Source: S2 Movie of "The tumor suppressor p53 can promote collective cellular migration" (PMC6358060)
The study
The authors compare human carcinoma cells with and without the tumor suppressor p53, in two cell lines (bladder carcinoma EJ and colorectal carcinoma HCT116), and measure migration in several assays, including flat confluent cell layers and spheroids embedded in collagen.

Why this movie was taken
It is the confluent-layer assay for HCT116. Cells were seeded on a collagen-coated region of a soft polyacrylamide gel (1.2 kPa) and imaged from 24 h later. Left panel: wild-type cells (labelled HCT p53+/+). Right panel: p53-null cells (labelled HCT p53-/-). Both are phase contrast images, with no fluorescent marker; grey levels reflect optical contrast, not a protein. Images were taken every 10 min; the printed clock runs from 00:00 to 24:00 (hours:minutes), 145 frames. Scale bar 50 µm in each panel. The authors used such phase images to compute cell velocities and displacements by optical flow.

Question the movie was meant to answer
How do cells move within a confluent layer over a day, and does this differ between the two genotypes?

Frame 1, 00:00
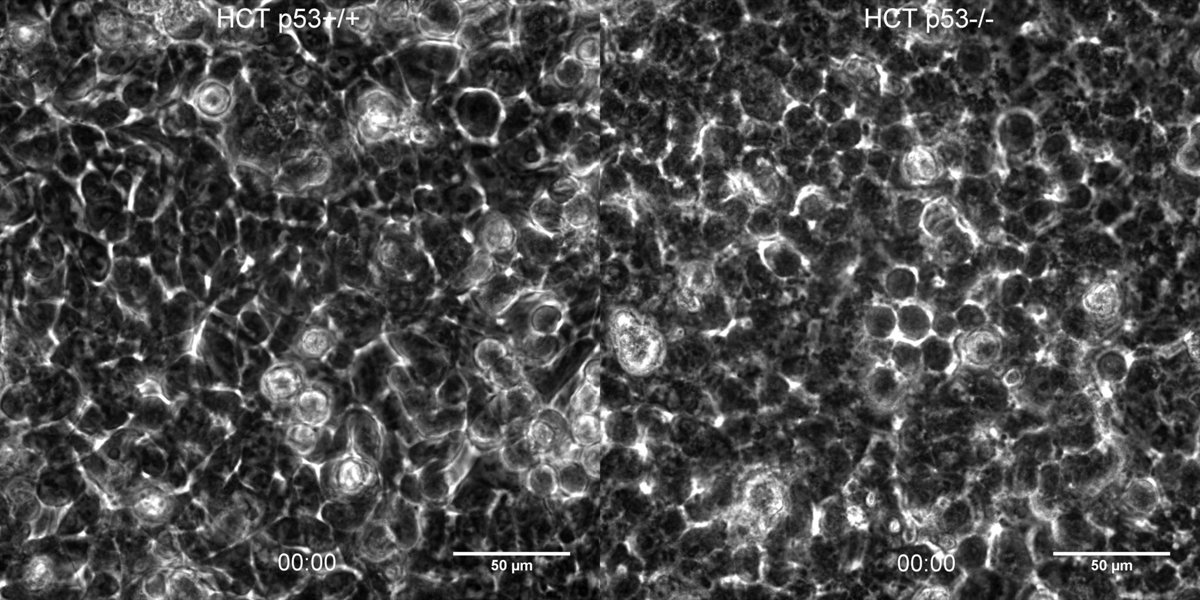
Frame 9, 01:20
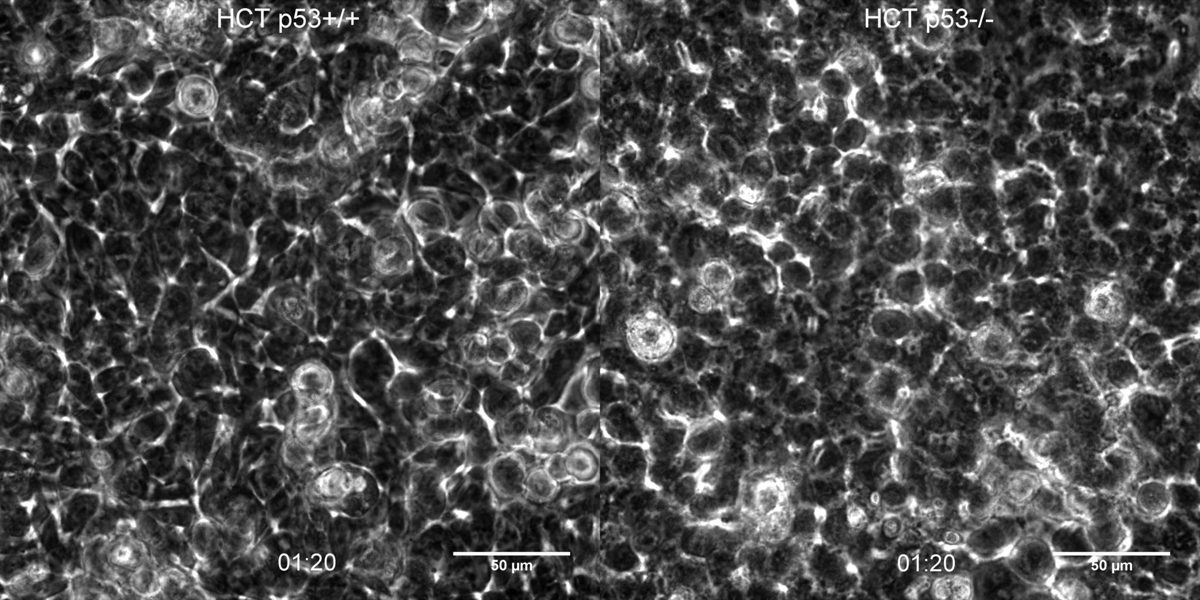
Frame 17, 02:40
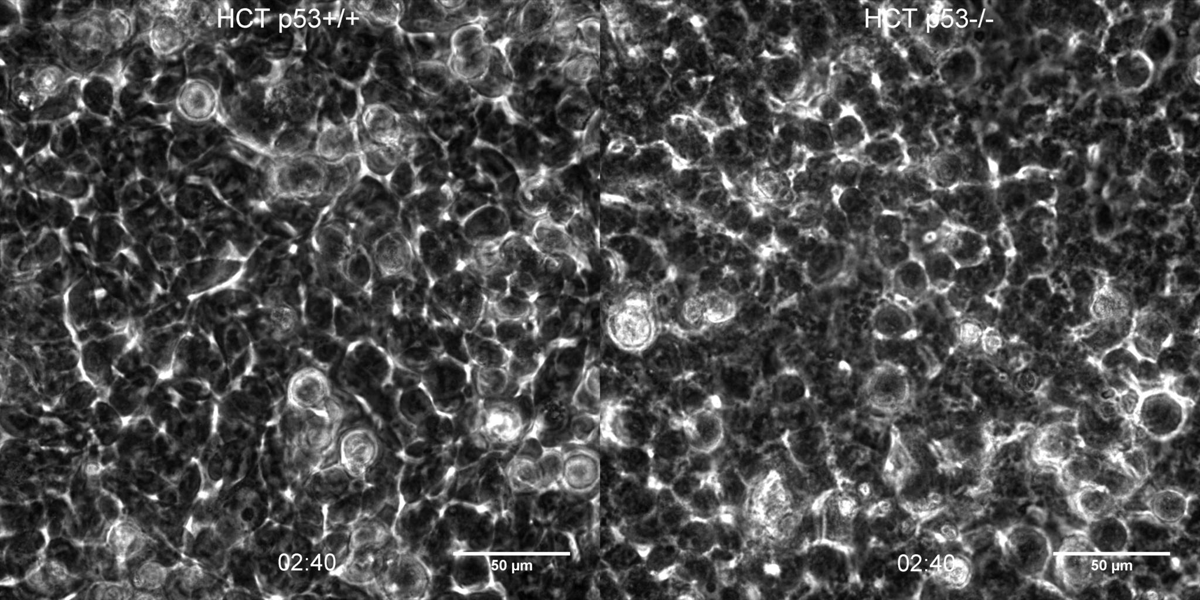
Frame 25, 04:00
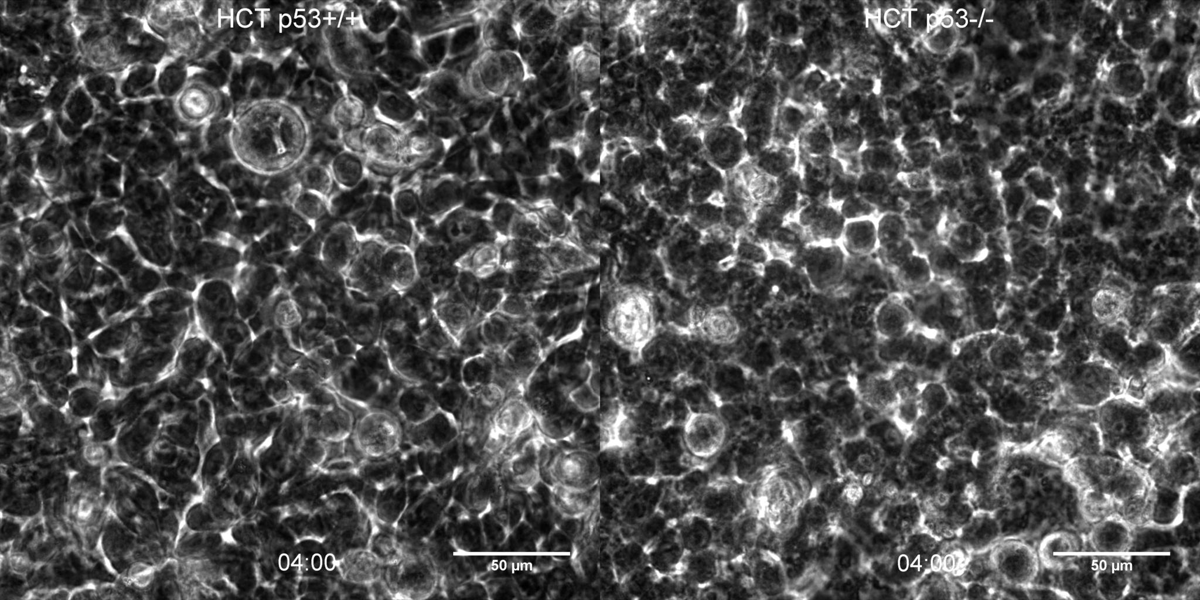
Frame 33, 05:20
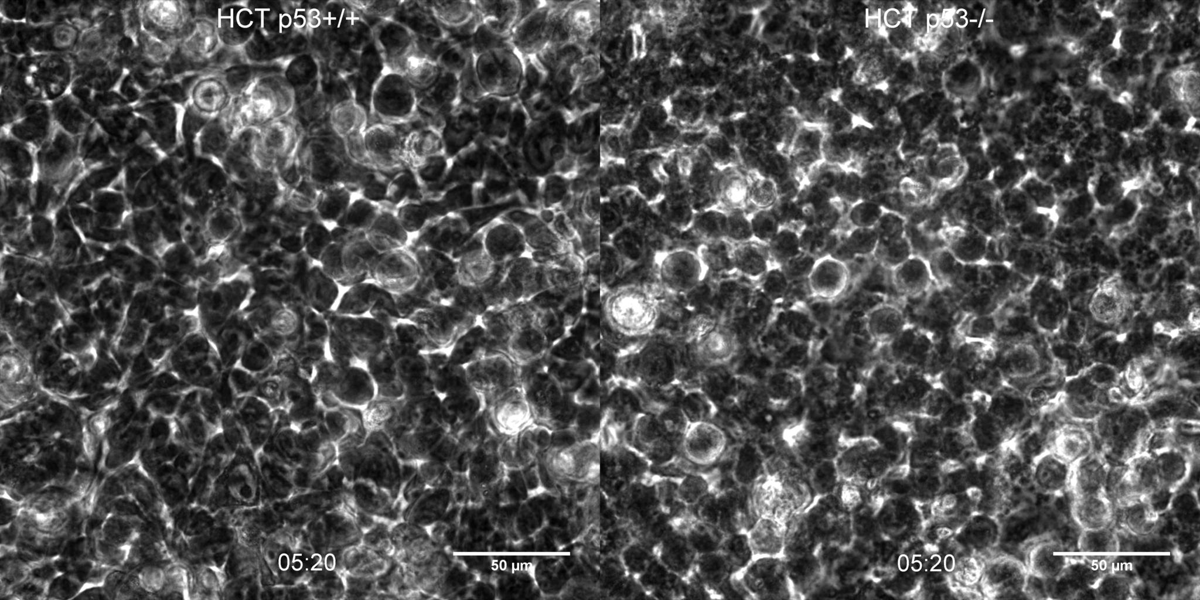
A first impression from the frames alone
The wild-type speed excess is nearly the same ratio at every time scale, pointing to stronger local fluctuation rather than more persistent migration. Local speed averages about 6.2 against 3.9 µm/h over 10 min, 2.8 against 1.7 µm/h over 2 h, and net travel over 4 h is about 6 against 4 µm. These ratios stay near 1.5 to 1.65. If p53 loss mainly shortened directional persistence, the gap should widen with lag. A steady ratio is instead what a change in the amplitude of contractile jostling or neighbour-exchange rate would give (inference). Both layers also seem to gain little net travel between 2 and 4 h, as in a caged, near-jammed tissue, but the 2 h and 4 h figures may come from different averaging.

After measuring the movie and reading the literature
P53 cells move faster, but not straighter
In one filmed field of each type, crowded colon cancer cells with p53 outpaced cells without it by about 1.5-fold whether measured over ten minutes or eight hours, which fits faster rather than straighter movement, as the original paper already reports.

Is the wild-type excess the same at all time scales, and does that say what kind of motion p53 changes? Everything here rests on one field per genotype.

The excess is real and, on average, steady. Wild-type HCT116 moves at 5.6 and null at 3.9 µm/h over 10 min. Net travel along flow paths differs by 1.43-1.53 from 10 min to 8 h. Wild type leads in 12 of 12 overlapping start times and 16 of 16 quadrant pairs, but in single start times the 4 h ratio is 0.80 to 1.30 of the 10 min ratio, so modest drift is not excluded. Template tracks give 1.46-1.67 when checked backward and 1.71-1.90 unchecked; most wild-type tracks are lost by 4 h. Flow noise is too small to make the effect.

The cage does not hold. Net travel grows about 1.5-fold between 2 and 4 h in both layers, and the mean squared displacement exponent stays above 1 up to 4 h.

In synthetic movies, a pure speed change gave a flat ratio and a fourfold persistence change one rising from 1.12 to 1.74. Longer persistence in wild type is therefore disfavoured. But scrambled frame order also gives a flat ratio, so flatness cannot tell jostling from neighbour exchange or a faster clock. Wild type at 10 min sampling nearly matches null at 20 min (0.88-1.05), and no single amplitude factor fits the velocity autocorrelation. In the EJ layer the ratio widens from 2.05 to 2.75, with very unequal density: flatness is not general. Contraction and neighbour exchange were not measured.

The source paper already gives the biological answer: speed ratio 1.64, diffusion ratio 2.15, and no longer persistence in p53-expressing cells; S3 Fig gives wild-type HCT116 a slightly shorter one. Its displacement curves still rise at about 190 min, though by eye they imply a ratio near 1.86, and their absolute values are several times mine; I could not resolve that. The authors credit traction; Figs 4 and 5 add more E-cadherin and fewer cryptic lamellipodia in null, and none of these was tested here.

One lead remains. Velocity correlation at 50-70 min is similar in the two fields (0.032 v 0.031), while at 10 min it is 0.351 v 0.101. Earlier loss of wild-type paths could produce this. Nuclear tracking in replicate, density-matched fields would decide.

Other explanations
1) Clock rescaling (wild type runs the same motion about twofold faster). For: wild type at 10-min sampling v null at 20-min gives 0.88-1.05 over matched frame lags; image correlation decays roughly 2.4-3.5 times more slowly in null (interpolated); r about 2.05 fits the autocorrelation better than amplitude. Against: chi-square 172 over 12 lags is still a bad fit, the 0.88-1.05 trend is not flat, and published persistence ratio 0.8 is far from 0.5. Partial role 35%, sole cause 10%.
2) Longer wild-type persistence. For: higher normalised correlation at the first lag (0.30 v 0.18), though noise lowers null more. Against: no widening and S3 Fig goes the other way. 7%.
3) Flow noise or image turnover as main cause: floor too low, but it weakens the test, and faster wild-type tracks are lost more often. 7%.
4) Field, density or focus difference: one field per genotype and no density match, so not excluded for this movie; Fig 4B, C fields of null look more regularly packed. The authors find the same direction in n = 6-8. 10% as main cause.
5) Caged, near-jammed layer: contradicted up to 4 h and by Fig 1E inset; the late fall of the null exponent to 0.87 is weak support. 5%.
(Rivals overlap; figures are not meant to sum to one.)

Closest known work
Nearest: PMC6358060 (source, opened): same cells, same movie, and the same conclusion that the excess is speed and not longer persistence. Left as new: only the explicit ratio against lag, which follows from their numbers, and the autocorrelation detail given as the novel case. PMC5507264 (opened, passages): speed distributions, velocity autocorrelation and mean squared displacement divided by mean squared speed in MDCK and B16F10 at several densities; same kind of analysis, no p53. PMC9577106 (opened, passages): caging, traction and unjamming under compression in breast monolayers; different perturbation. PMC7075903 (search listing only): active-matter model of persistent motility in confluent sheets.

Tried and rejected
Direct window matching at lags of 20 min or more: matches degrade (wild-type correlation 0.57 at 20 min, 0.44 at 1 h) and displacement saturates at the search limit, as for unrelated frames; well-matched windows alone gave 1.84-1.85 at 20-30 min against 1.57 at 10 min, a rise that goes against flatness, but mismatches are more common in wild type. Persistent-random-walk fits: 9.0 and 10.7 min, near the frame interval and lowered by noise; 4D/v² was 22.9 v 25.1 min, same order as S3 Fig. Texture autocorrelation as a density proxy: no clear cell-spacing peak. Literature searches on p53 with persistence or monolayers returned only the source paper on point.

